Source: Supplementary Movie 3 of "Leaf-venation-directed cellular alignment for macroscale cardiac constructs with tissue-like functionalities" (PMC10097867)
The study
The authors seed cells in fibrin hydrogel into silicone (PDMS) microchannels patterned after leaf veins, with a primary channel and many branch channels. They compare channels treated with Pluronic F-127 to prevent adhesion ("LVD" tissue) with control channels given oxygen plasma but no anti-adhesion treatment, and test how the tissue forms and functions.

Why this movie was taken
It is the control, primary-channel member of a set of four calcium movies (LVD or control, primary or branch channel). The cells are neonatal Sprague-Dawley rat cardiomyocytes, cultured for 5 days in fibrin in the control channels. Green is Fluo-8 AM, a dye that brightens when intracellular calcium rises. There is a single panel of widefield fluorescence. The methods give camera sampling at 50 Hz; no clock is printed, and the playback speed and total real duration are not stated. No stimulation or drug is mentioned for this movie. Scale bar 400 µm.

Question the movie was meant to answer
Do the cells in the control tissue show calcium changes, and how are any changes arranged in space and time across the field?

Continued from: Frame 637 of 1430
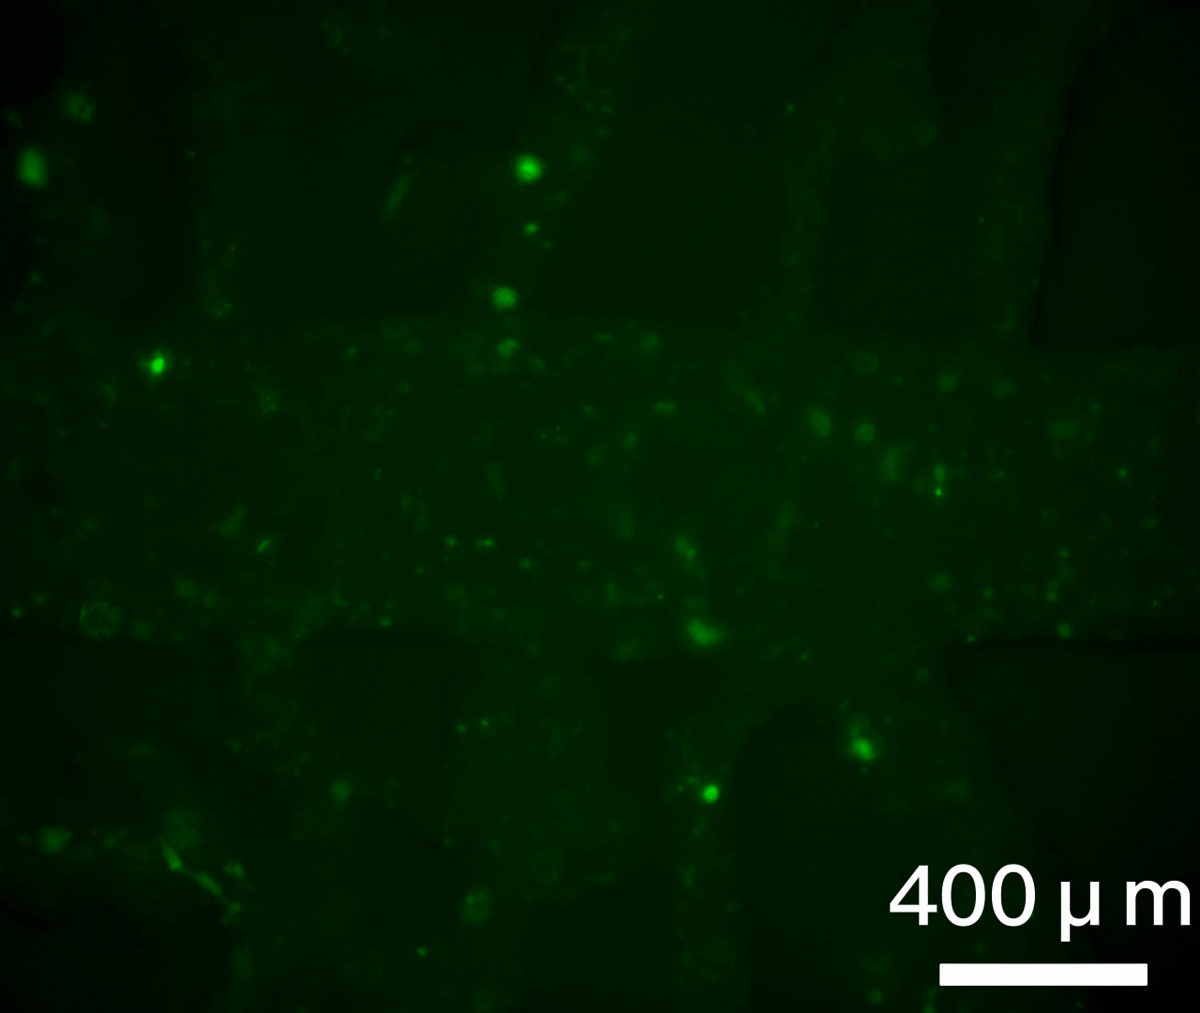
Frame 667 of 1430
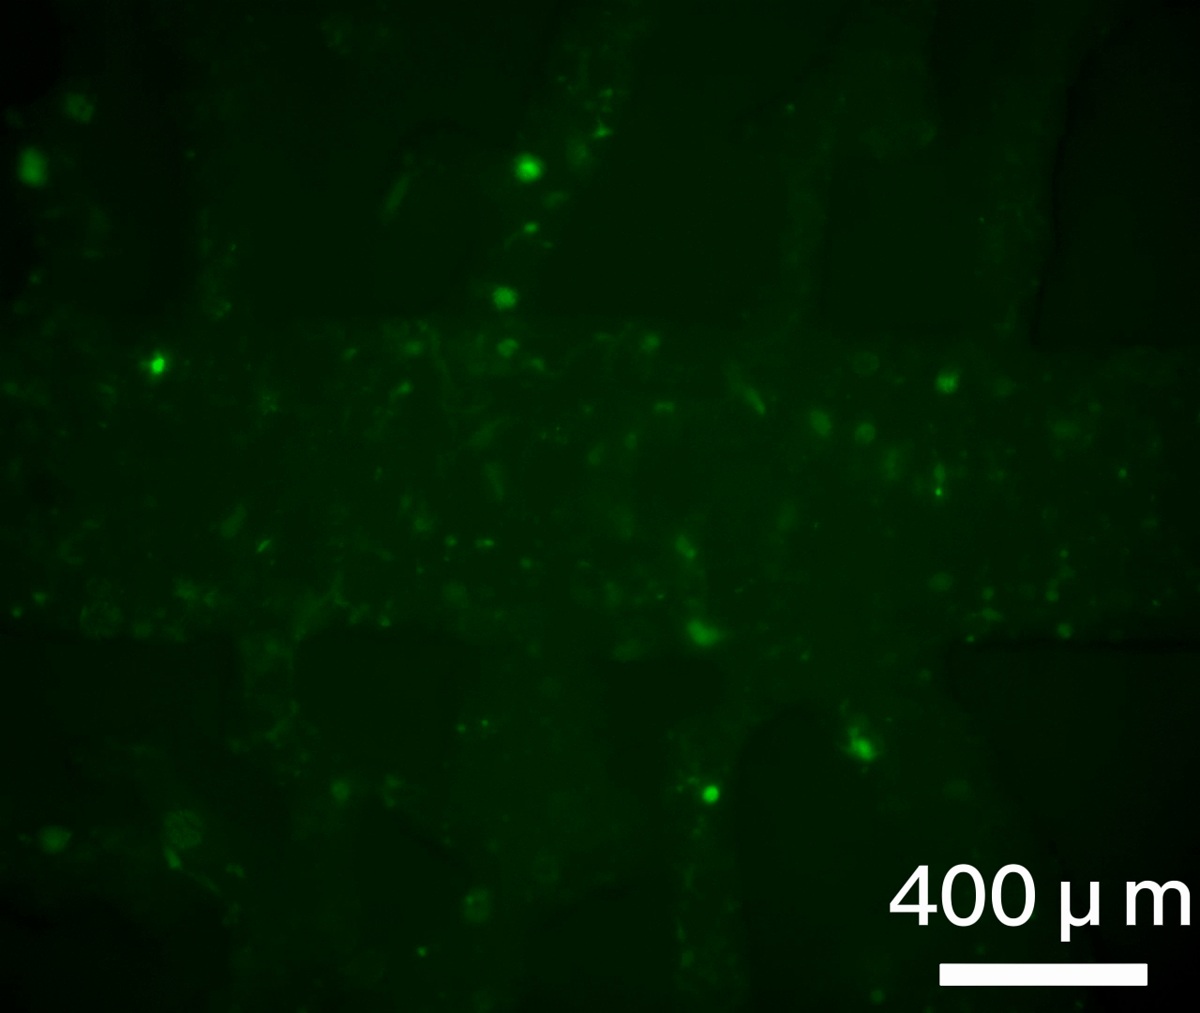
A second wide beat-like event is under way, and this time a side branch clearly leads. Between frames 643 and 652, a star-shaped cell and its neighbours in the branch that also led at 466 raise calcium along with a thin process, while the primary channel barely changes. One elongated primary-channel cell follows at 658. By 667, many more brighten along the channel, including the strand running into a branch on the opposite side and cells within that branch. The strongest early rise lies near the mouth of the leading branch, as expected if excitation enters the channel there.

The branch leads the broad response by about two camera images, yet the later cells, spread over more than 1 mm, begin to rise within a single image. One explanation is a conduction delay where a narrow, sparsely coupled branch must excite the wider channel; an unseen pacemaker elsewhere could also explain it. This event comes about 27 images after the first, suggesting slow spontaneous pacing. The strand cells active at 637 fade by 667, so they look like a separate firing. Many cells again stay unchanged.

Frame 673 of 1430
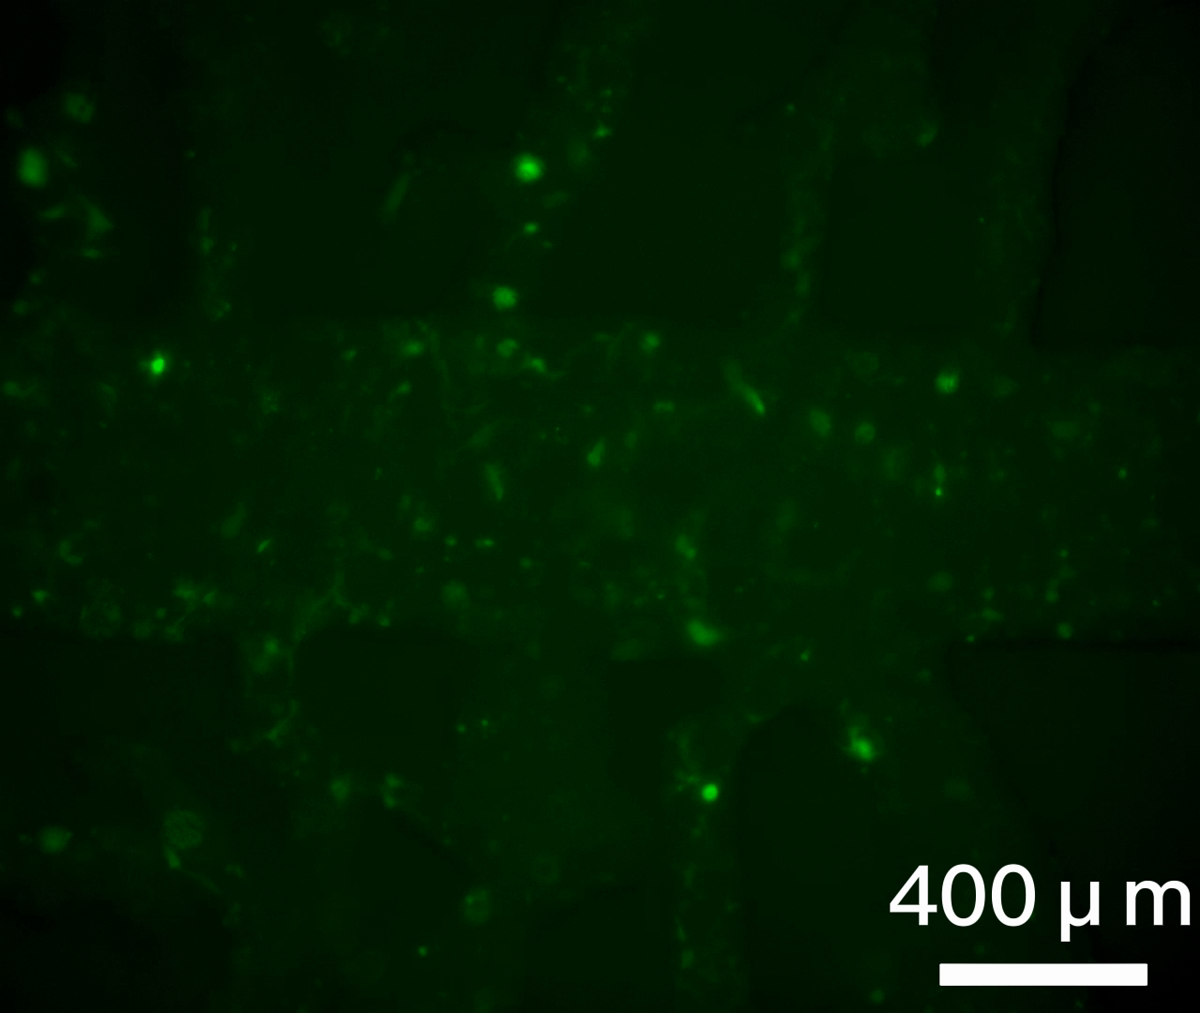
Excitation keeps spreading through the tissue, and the second wide event now recruits cells in branches on both sides of the primary channel. One camera image after frame 667, a cluster in a branch near one end of the field lights up from almost nothing. Cells in other branches on the same side and in two branches opposite brighten too, as do elongated primary-channel cells already rising at 667. Central channel cells were already at about half their peak at 667, so excitation moves outward from the middle. The star-shaped cell in the leading branch is already slightly dimmer, as expected if it fired first.

The newly active cells span about 1.7 mm. If that star-shaped cell's group was the source, excitation took about three images to reach the far cluster, roughly 1 mm away. That is at most about 17 mm per second, even with images 20 ms apart, against about 150 mm per second in neonatal rat monolayers (PMC10920281), suggesting winding paths and sparse gap-junction contacts. A separate trigger remains possible. The end of the primary channel that skipped the first event stays silent again. It fires by itself, most recently at 517, so poor coupling to this network is likelier than poor excitability.

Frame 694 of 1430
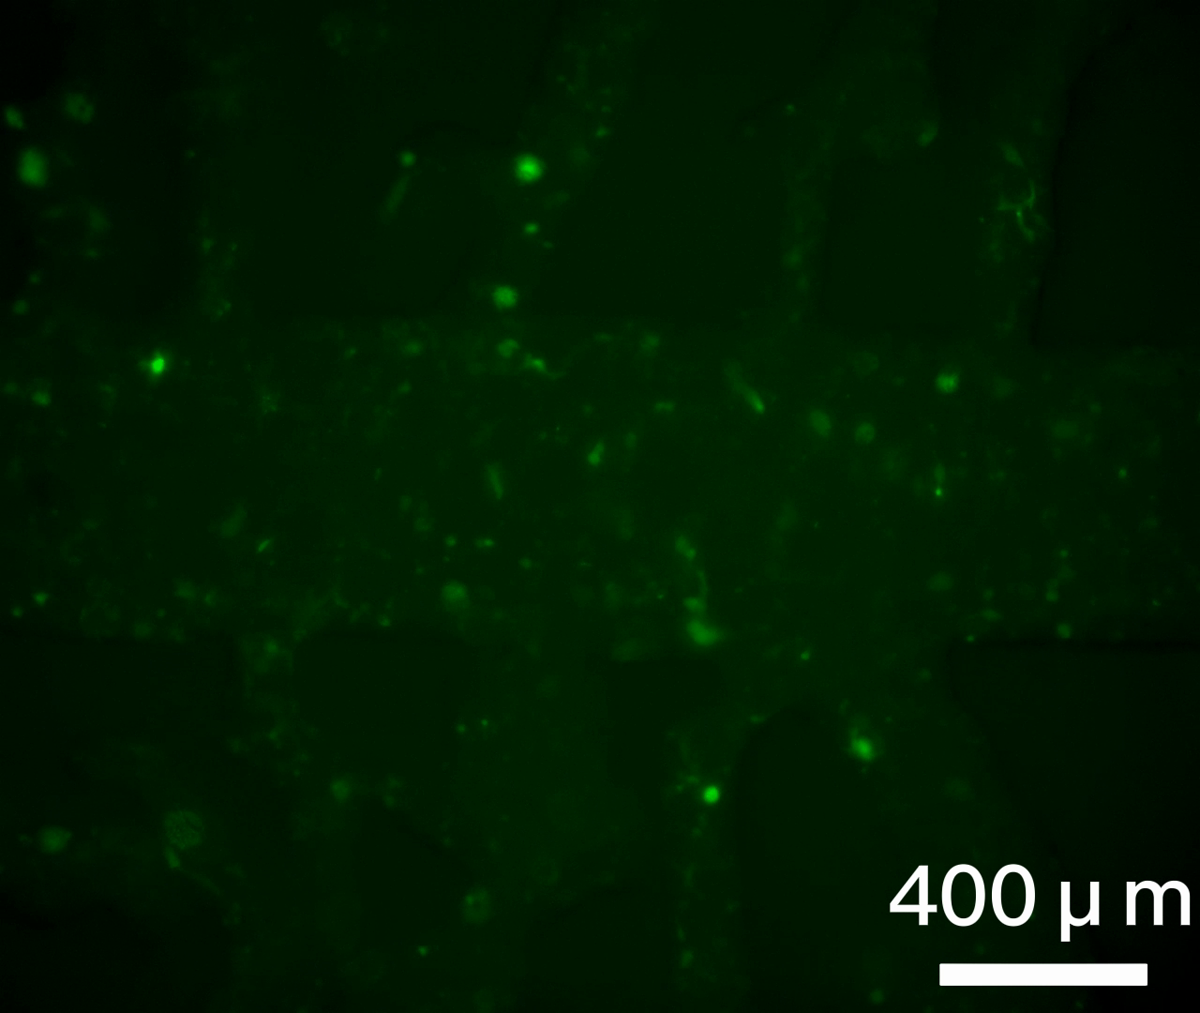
The second wide event is ending as a late, patchy response: early cells clear their calcium while a few stragglers have only just fired. The far branch cluster that lit at 673 and the strand running into the opposite branch have lost half or more of their rise by 694, three camera images later, a beat-like recovery.

Meanwhile a thin curved process near one primary-channel wall brightens at 679, two images after the first channel cells, and stays raised. It was also late at 481, which favours delayed conduction to it over coincidence. The branched cell at the side-channel wall shows a trace at 688 and has clearly fired by 694, about four images behind the channel. It lags more than in the first event, and primary-channel cells near its branch stay quiet. It also fired at 136 and 322 without any primary-channel response, so an independent pacemaker explains it at least as well as conduction. A few scattered cells also brighten late, probably on their own.

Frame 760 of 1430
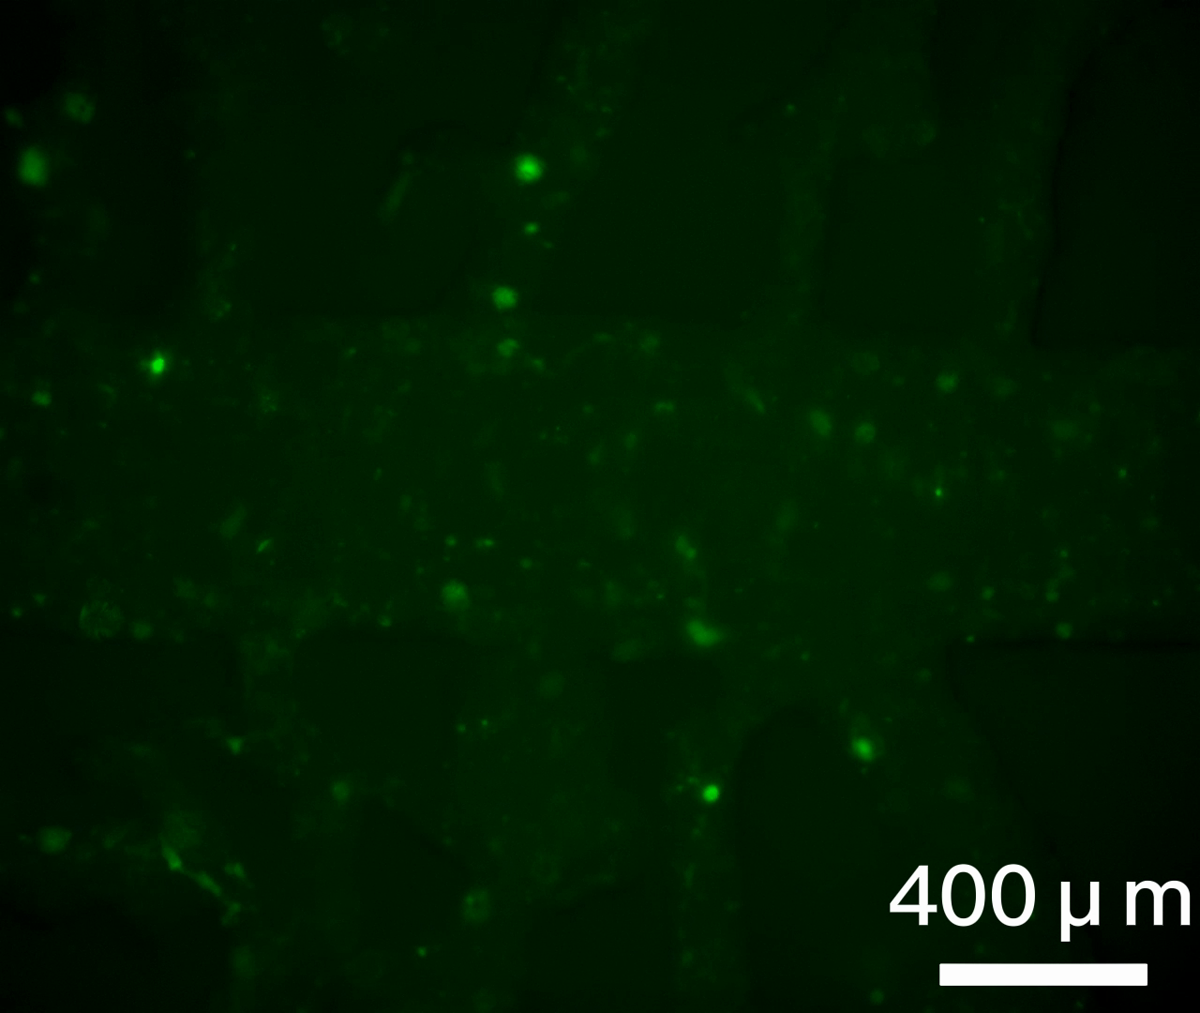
The wide event ends and the tissue returns to rest, while activity restarts only in local pockets. The late responders now clear their calcium: the branched cell stays bright through frame 705, fades from 716 and is faint by 727, and the curved process and an elongated primary-channel cell fade over a similar time. Recovery over a few camera images fits a delayed beat, with SERCA and the sodium-calcium exchanger probably doing the clearing.

Near the wall of the primary channel, two neighbouring rounded cells rise from about 730. One recovers within about three images, but the other is still raised at 760. That is slow and prolonged, more like a calcium wave than a beat.

At 760, the elongated strand about 180 µm long in a side branch brightens along its length within one image, as do cells nearby. Weakly responding cells up to about 0.8 mm away rise in the same image or the next. Such a rise suggests electrical coupling, in a group wider than the strand. The strand also fired at 445 and 637, intervals of about 27 and 17 images, so it probably has its own irregular pacing. The primary channel has not followed so far.

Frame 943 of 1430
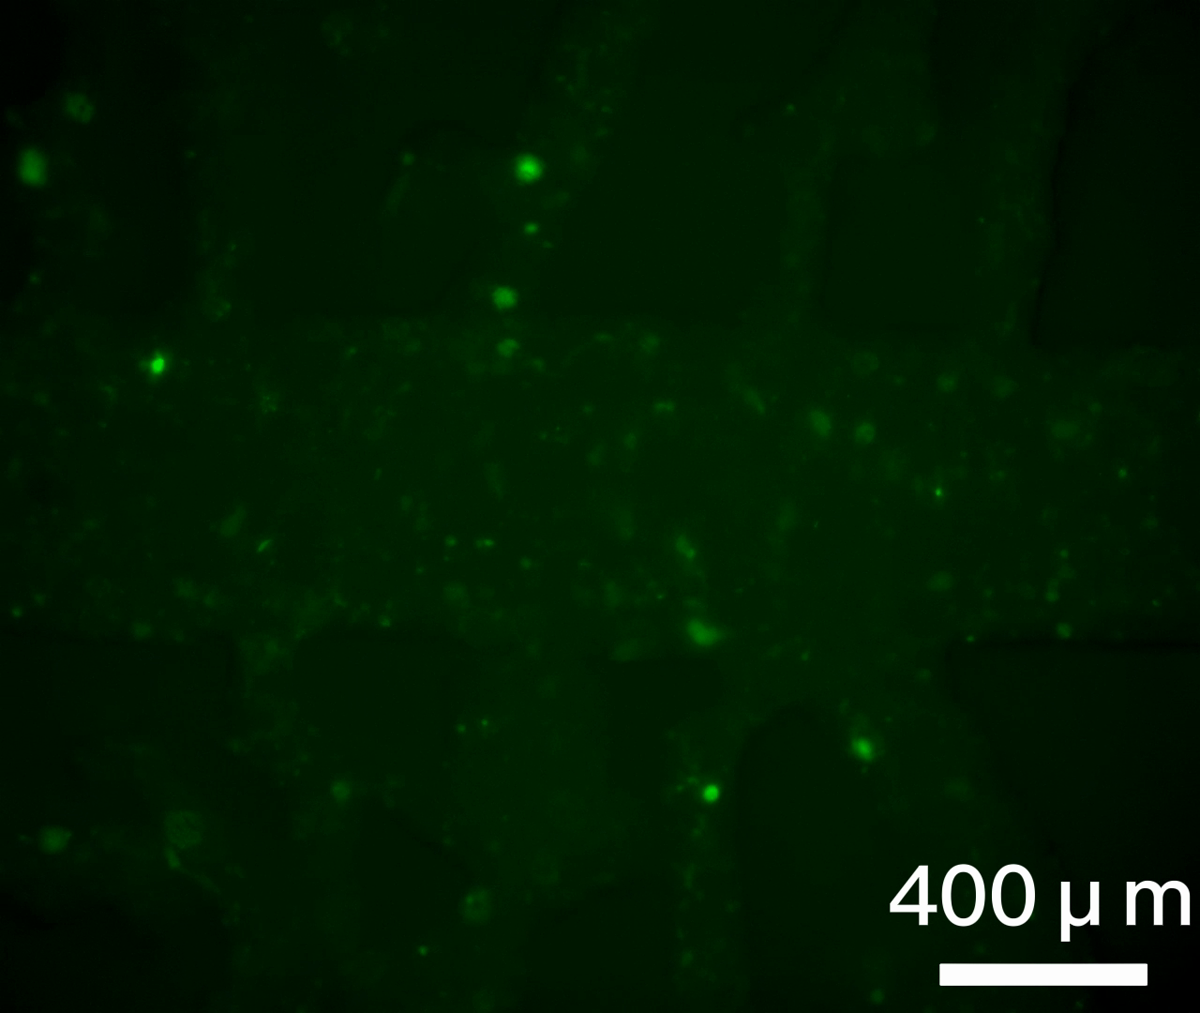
The tissue goes back to local activity, with separate groups beating out of step. The strand in the side branch clears its calcium by frame 791, then fires again at 859 and is fading by 882. Its last three firings, at 637, 760 and 859, are about 17 and 14 camera images apart, which supports a small, somewhat irregular local pacemaker, probably confined by too little current reaching the primary channel. The large rounded cell beside it rises with it but stays raised through 943, so the two handle calcium differently.

Other groups fire in turn: the self-firing end of the primary channel at 787, a side branch at 874, and at 886 another branch across the channel, where several cells rise together over about 400 µm. That branch joined both wide events but now fires without the channel. A rounded primary-channel cell and a small cell in the strand's branch hold calcium high past 791, then recover more slowly than a beat. One of the paired cells at the primary-channel wall brightens alone from 901 and is dim by 943.

The primary channel shows no shared rise anywhere in this interval, including near 862, where the earlier spacing would predict one. This weakens my suggestion of regular tissue-wide pacing.

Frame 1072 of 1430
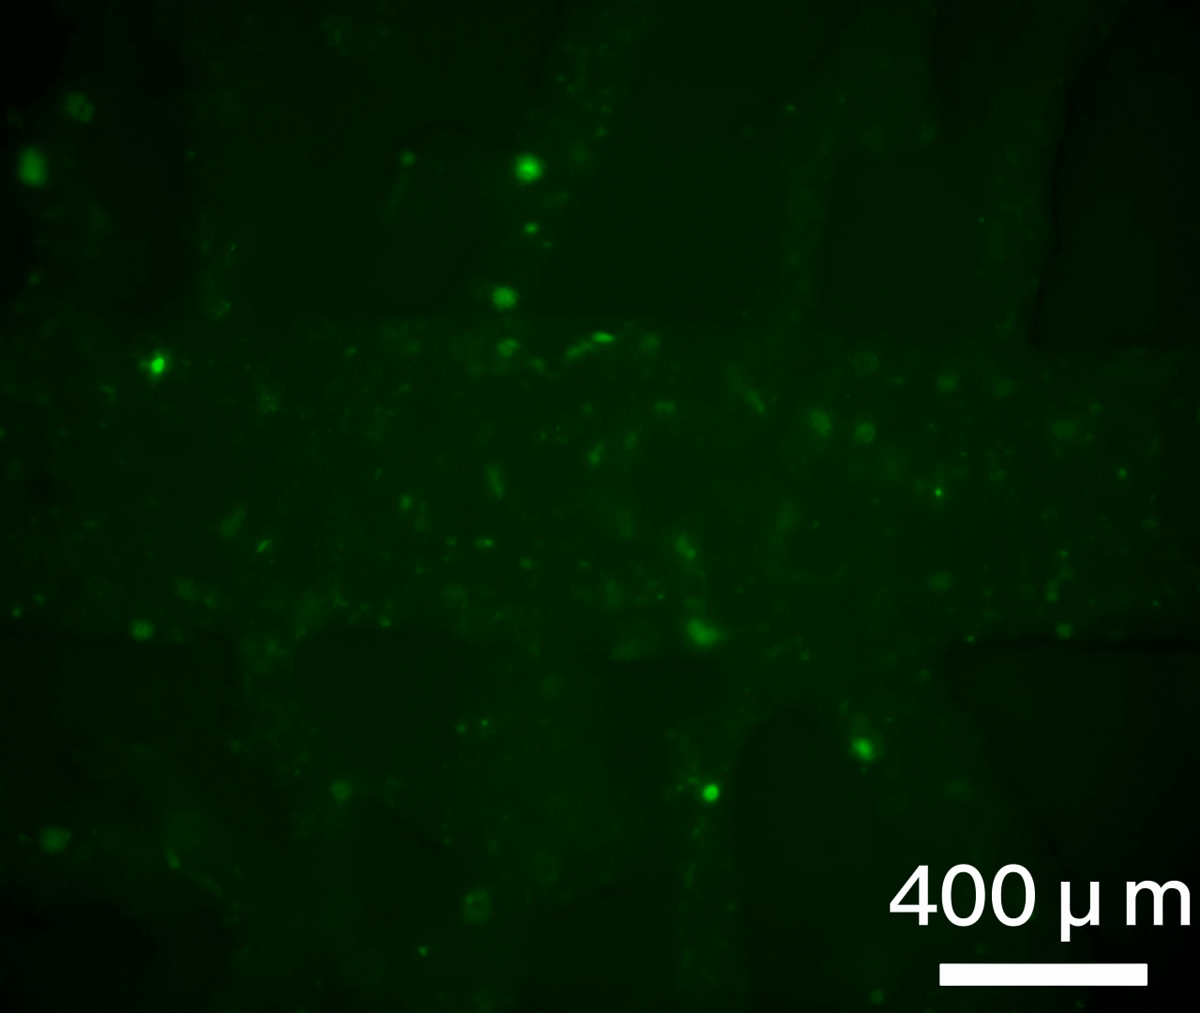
The tissue stays in local, asynchronous activity, with groups firing in turn and no shared beat. From frame 1000 to 1009, cells over roughly 300 µm of one branch brighten together, then fade over the next few camera images. This is the branch that led both wide events, yet the primary channel does not follow now. Its firing may fail to excite the channel this time, through too little current or a poorly coupled junction, or it may not be the trigger at all. A different branch fires alone at 1030.

Inside the channel, one rounded cell peaks around 1009, a second cell at 1030–1051 and an elongated cell from 1045. The last lies between the first two, so this is not one advancing wavefront; separate triggers are likelier. Two end-to-end cells near the wall rise together at 1051 and are brighter at 1072, probably a coupled pair.

The large rounded cell raised since about 865 recovers by about 1007, a slow, non-beat-like clearance. Its neighbouring strand stays silent throughout this interval, so its pacing is irregular rather than fixed. Wide beats are also absent, so regular pacing at the first interval now looks unlikely.

